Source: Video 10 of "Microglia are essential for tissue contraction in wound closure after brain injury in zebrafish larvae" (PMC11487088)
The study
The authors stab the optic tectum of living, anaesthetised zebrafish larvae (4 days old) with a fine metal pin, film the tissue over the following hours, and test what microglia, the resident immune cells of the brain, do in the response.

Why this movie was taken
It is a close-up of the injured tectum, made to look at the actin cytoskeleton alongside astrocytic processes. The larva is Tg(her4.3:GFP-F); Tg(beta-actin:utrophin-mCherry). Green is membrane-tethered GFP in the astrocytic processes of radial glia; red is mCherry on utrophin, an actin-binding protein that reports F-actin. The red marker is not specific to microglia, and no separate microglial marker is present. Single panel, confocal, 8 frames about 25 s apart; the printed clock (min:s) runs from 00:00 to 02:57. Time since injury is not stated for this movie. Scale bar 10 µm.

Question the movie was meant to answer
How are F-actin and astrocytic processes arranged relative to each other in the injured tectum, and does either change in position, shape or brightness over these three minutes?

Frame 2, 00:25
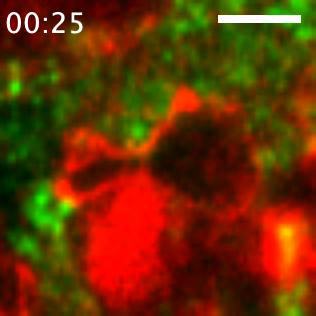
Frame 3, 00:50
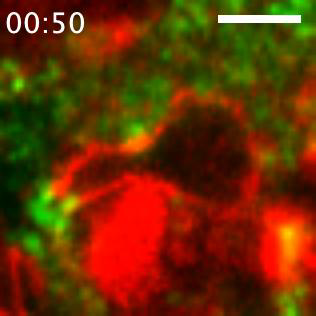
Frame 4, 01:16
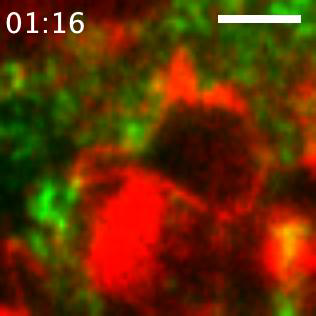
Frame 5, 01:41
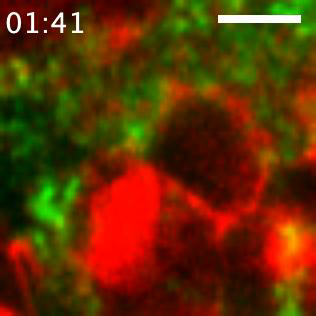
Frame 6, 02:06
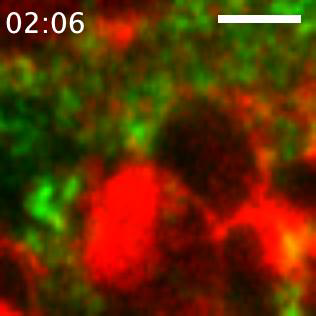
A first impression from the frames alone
Small glial branch turns from a rounded blob into a separate rod as the F-actin arms retreat, then keeps that shape with no visible recoil. Frames: at 00:25-00:50 the branch is short, round and overlapped by utrophin where the arms end. At 01:16 the arms draw back, the branch becomes rod-like and its tip shifts about 2 µm relative to the main strand, with overlap left only near the tip. From 01:41 to 02:57 it is free of F-actin overlap, still a rod, with no clear link to the strand in this plane. Knowledge: an elastic process pulled under load should relax at least partly once released. Inference: the branch may have been tugged and left slack or plastically deformed, pinched off as a fragment, grown by itself, or tilted into focus. It is the only glial element in the movie whose shape change coincides with actin withdrawal.

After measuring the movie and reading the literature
Pulled glial branch stays displaced after actin withdraws
In one injured fish brain, one small glial branch shifts by roughly 1.4-1.8 µm as actin-rich arms draw back and is still shifted 76 s after they are gone, but the authors already draw this pull in Figure S7, and the branch was a rod before the arms overlapped it most.

What cannot be tested comes first. This is one branch in one plane, with no force measurement, no microglial marker, 25 s sampling and at most 101 s of follow-up after release. None of the other four movies opened shows a comparable natural release.

A small glial branch beside a thicker strand sits where two F-actin arms end. The first reader saw it turn from a blob into a separate rod as the arms drew back, then stay put.

The shift is real. Between frames 3 and 4 the tip moves 1.8 µm along the pull direction against the strand, and the whole branch 1.3-1.5 µm against four of four local references; whole-field drift is 0.1 µm or less. Other glial patches step by a median of 0.27 µm. Two of 204 steps exceed 1.2 µm, both from one dim patch whose match is not robust. Red overlap persists in frame 4 and is gone in frame 5.

Three results count against the account as written. The branch is already a rod in frame 1 and rounds in frame 2 as the bright arm overlaps it, so the sequence is rod, blob, rod. A step back of 0.3-0.6 µm appears at frame 5 against all four references and is recovered by frame 6. It is within control scatter, so a brief partial recoil is neither shown nor excluded. And the link to the strand remains at half or more of peak brightness. The net advance beyond frame 1 is 0.8-1.1 µm with three references but only 0.16 µm with the fourth.

The best reading is a traction event with spring-back from compression contributing. Force, attachment and cell identity are inferred. Fig S6A shows utrophin enriched at the edge of an mpeg1-positive cell, which supports but does not prove that the arms are microglial.

Persistence does not show plastic deformation. After laser cuts the authors find no significant glial movement in the first minute and significant retraction at 4 minutes. In Video 8 I could not separate local recoil from movement of the field. In Video 7, a knitting event, glia hold position after the microglia leaves, but that is a different event.

Fig S7 already presents this branch as the astrocytic node pulled by a microglial protrusion, with start and end lines and a final separate rod. It starts at movie frame 2 and stops at frame 5. The closest outside case opened is microglia stretching or drawing filopodia from dendritic spines (PMC5964317).

Verdict: a real event, already in the source paper, with the blob-to-rod and no-recoil parts overstated. What is left is a baseline caution and 76 s of persistence in one branch.

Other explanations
1. Compression, then spring-back: the arm pushes the branch down in frames 2-3 and it re-extends on release (about 17% as the whole story). For: rod in frame 1, rounded at peak overlap, and net advance only 0.16 µm against the lower-left blob. Against: net 0.76-1.09 µm with three other references, and in frame 4 the tip still overlaps the retracting arm.
2. Tilt or focus change (about 10%). For: single plane; the strand drifts about 1.5 µm over the movie. Against: strand registration 0.96-1.00; area and summed green roughly conserved.
3. Active growth (about 5%). Against: 1.3-1.8 µm in one 25 s step with no rise in summed green.
4. Fragment pinched off (about 3%). Against: a bridge at about half of peak remains and the piece is not carried off.
5. Plastic deformation: not separable from slow relaxation here.
6. Bleed-through or drift: excluded by checks.

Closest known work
Nearest: PMC11487088 (opened, source paper), same event in Fig S7, SAT and knitting in Fig 5, slow glial response in Fig 6. Left as new: only the earlier rod (frame 1) and the later persistence (frames 6-8) of one branch.
PMC5964317 (opened): in mouse hippocampal slices, microglial contact stretches spines (2/31) and induces spine-head filopodia (13/31) towards the microglial process, lifetimes 12-27 min; pulling is one suggested mechanism. Same: a thin process lengthens towards microglia and the change can last. Differs: neuronal spines, minutes-scale.
PMC9837165 (not opened, abstract only): macaque retinal microglia engulf pieces of glia; bears on the pinch-off rival.
Liu et al 2016, macrophage mechanical action in vessel repair: cited by the source, not found in searches, not opened.

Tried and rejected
Watershed lobe centroids as reference: lobes split differently between frames and gave an apparent 0.5 µm relaxation from frame 4 to 5. I had set that aside, but four template references give 0.33-0.60 µm, so the step back is now reported. The two large control steps were checked: one dim patch, matches not robust. First V7 script failed; rerun: red falls from 39.5 to 0.9 while the knit matches the final frame at 0.94-0.98 within 6 px from frame 6. V8 glial displacement now measured: at 0.065 µm/px, the region near the cut moves about 0.7 µm, the top of the field about 0.7 µm, the far arm at least 0.9 µm (search limit reached), so no local recoil can be read. Searches in checks gave no closer case than those listed.

